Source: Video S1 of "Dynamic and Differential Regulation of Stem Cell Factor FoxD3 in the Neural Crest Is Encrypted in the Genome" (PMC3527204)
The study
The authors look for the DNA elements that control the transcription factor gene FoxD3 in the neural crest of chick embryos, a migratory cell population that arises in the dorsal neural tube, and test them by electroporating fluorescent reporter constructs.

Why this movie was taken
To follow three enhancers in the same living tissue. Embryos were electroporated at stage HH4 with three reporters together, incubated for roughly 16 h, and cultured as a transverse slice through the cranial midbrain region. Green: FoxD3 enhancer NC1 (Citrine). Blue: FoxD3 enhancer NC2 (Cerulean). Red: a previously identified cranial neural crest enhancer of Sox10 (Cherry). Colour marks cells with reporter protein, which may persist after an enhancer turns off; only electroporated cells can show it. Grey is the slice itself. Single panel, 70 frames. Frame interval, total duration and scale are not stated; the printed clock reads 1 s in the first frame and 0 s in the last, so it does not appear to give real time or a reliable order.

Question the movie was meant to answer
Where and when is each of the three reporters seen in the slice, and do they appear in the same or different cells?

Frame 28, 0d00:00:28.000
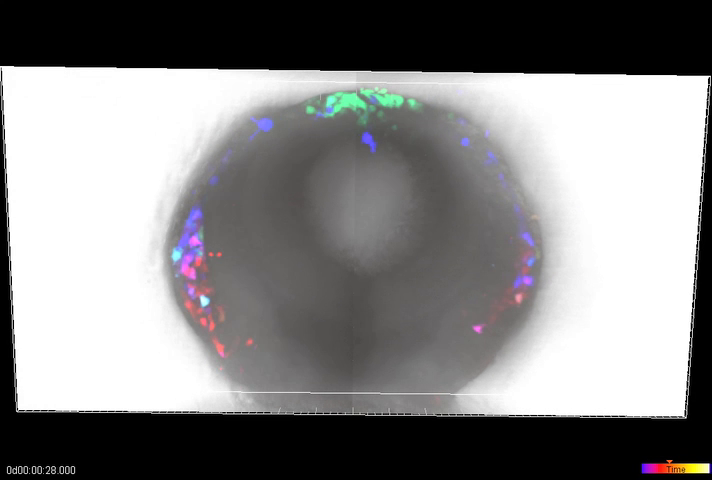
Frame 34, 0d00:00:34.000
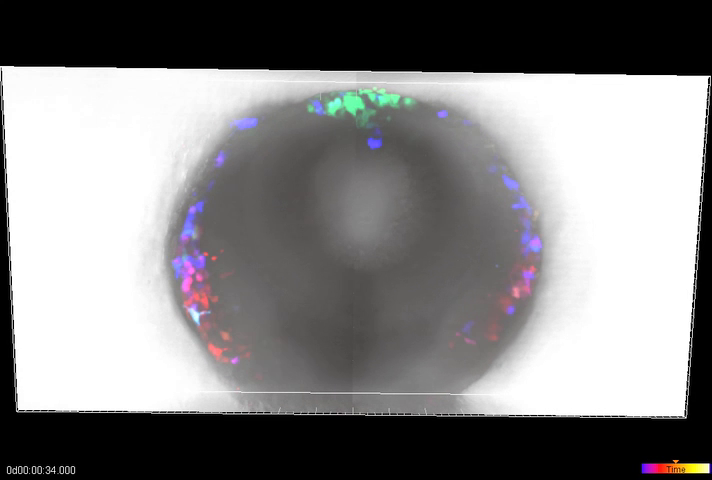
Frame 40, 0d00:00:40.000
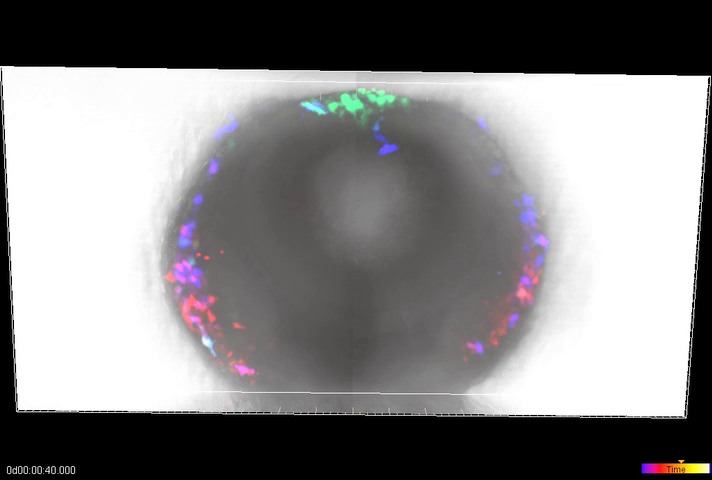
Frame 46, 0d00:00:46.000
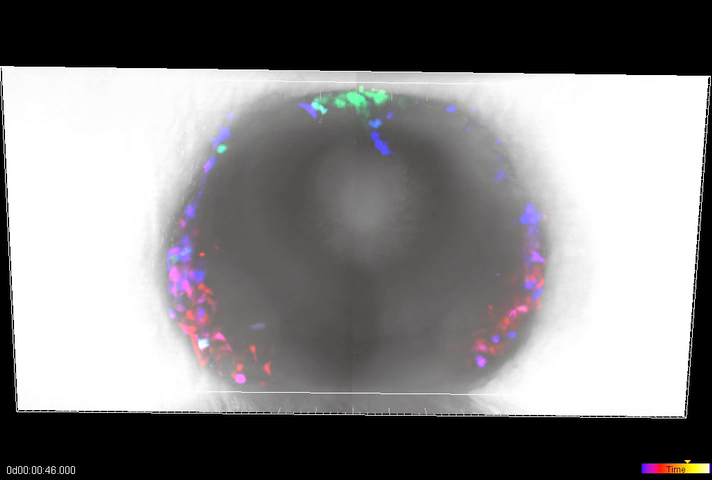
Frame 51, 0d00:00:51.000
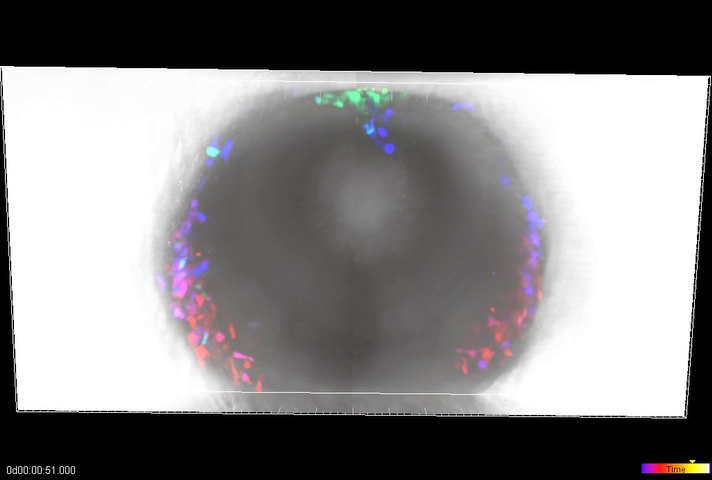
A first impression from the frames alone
A deep NC2-labelled group builds up near the lumen instead of joining the crest streams. Seen: one NC2 body lies deep in the dorsal wall from frame 1. It becomes motile from about frame 28. A short chain is present by frames 38-44, and by frames 55-69 there are several separate bodies, one with NC1 signal. None is seen to move onto either flank. Inference: these may be retained crest precursors, roof plate or dorsal neural progenitors, late crest about to leave, or ectopic NC2 activity. Division, arrival from the cluster and new reporter expression could all raise the count.

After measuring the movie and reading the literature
Late FoxD3-reporter cells inside the midbrain roof
In one cultured slice of chick midbrain, one cell inside the roof of the neural tube is joined by about five more showing the same late FoxD3 reporter, mostly in the middle or outer roof; one neighbour leaves along the normal surface route, and the source paper already points an arrow at this group.

Cranial crest cells form in the midbrain roof and leave over its surface to both flanks. NC1 reporter marks the roof cluster, NC2 mostly marks cells already on the flanks, and Sox10E marks migrating crest. The reader noticed NC2 cells inside the roof.

What cannot be tested comes first: there is one slice, no depth, no identity stain and no later frames. Video S2 is no repeat. It follows the same slice frame for frame (correlation 0.95-0.98), although its caption names other fluorophores.

The cells are real. One NC2 body sits on the midline for about 26 frames, then stretches. By frame 60 there are five bright bodies and one dim one; one of the six also carries NC1. NC2 signal in the roof rises two- to threefold, while flank totals do not. Both new sites that I timed fade in over several frames: the first from 35 to 150 units across frames 29-42, the second from near background to 126 by frame 48. That suggests new reporter, though a cell rising into view would look similar. The first body may divide at frames 42-45; overlap is possible.

Two parts of the claim fail. Cells do not build up near the lumen: that layer gains signal for a while, then returns to its starting level, and the lasting gain lies in the middle and outer roof. Nor is the group clearly barred from the streams. One NC2 body moves along the surface to the right flank, about 60 pixels over frames 55-67. It may separate from the group's shoulder at frames 51-54, but it is apart from the other bodies at frames 55-56, so its origin is open. Against my reading, no body deeper than about y130 leaves, and the lowest stays deep to the end.

The group shows no Sox10E: red ratio 0.03-0.07, against 0.23-0.84 on the flanks. This fits cells still in the tube, as the paper says Sox10 starts only on leaving.

The paper already arrows this group in Figure 3C as NC2 activity in very few cells within the neural tube, and discusses a switch from NC1 to NC2. It does not describe the growth, layers or fate.

I favour late premigratory crest showing NC2 in turn (55%). Roof plate or dorsal progenitors are the main rival (22%): trunk cells of this kind start ventral to crest, but lose Foxd3 as they move up (PMC4806459). Off-target activity or a culture effect (12%) and a depth artefact (11%) remain.

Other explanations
1. Roof plate or dorsal neural progenitors of the FoxD3 lineage (about 22%). For: they start ventral to the NC1 cluster, no Sox10E, the deep ones stay; PMC4806459 describes such cells in trunk. Against: those cells turn Foxd3 down as they relocate, whereas reporter rises here (though protein persists and trunk is not midbrain); no relocation of single cells was shown here.

2. Off-target NC2 activity or slice-culture effect (about 12%). For: short reporter outside its locus; the paper reports ectopic NC2 activity in melanoblasts; one slice. Against: restricted to the dorsal midline roof, not scattered through the tube.

3. Depth or projection artefact (about 11%): cells on the cut face, or labelled cells coming into view. For: rendered stack without depth data; tissue flattens (surface y93 to 85); gradual fade-in is also what a cell rising into the imaged depth would give. Against: lumen edge nearly steady, live shape changes, flanks do not brighten together.

Misdirected emigration toward the lumen: not supported, signal next to the lumen ends where it began.

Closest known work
PMC3527204 (source, opened; nearest): same cells, same slice, arrowed as NC2 activity in few cells within the neural tube. Left as new: only the time course, layers and absence of Sox10E in these cells, from one slice.

PMC5705662 (opened, passages): chick midbrain sections at HH9; premigratory crest heterogeneous, stem-cell niche around the dorsal midline, high FoxD3 in premigratory cells. Same place; fixed, no NC2 reporter.

PMC4806459 (opened, passages): trunk roof plate progenitors start ventral to crest, belong to the Foxd3 lineage and relocate dorsally as crest leaves. Similar geometry; trunk, and Foxd3 falls.

PMC2043494 (opened, passages): midbrain crest gathers in the dorsal tube and leaves as a multilayered mass; forced ets-1 also sends cells toward the lumen. Fixed tissue, no FoxD3 enhancer.

PMC8993216, PMC8063321, PMC8296657: seen as search abstracts only.

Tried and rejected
Independent repeat in Video S2: rejected, same recording. Late Sox10 onset suggested by pinkish bodies at k60-69 in brightened frames: rejected, red ratio at baseline. Build-up next to the lumen: rejected by layer sums. Global gain as cause of the rise: rejected. Connected-body counts as cell counts: rejected, touching bodies merge. Division shown by halving of signal: not clean because bodies overlap. Proving that the departing body came from the group: tried by back-tracking, unresolved.

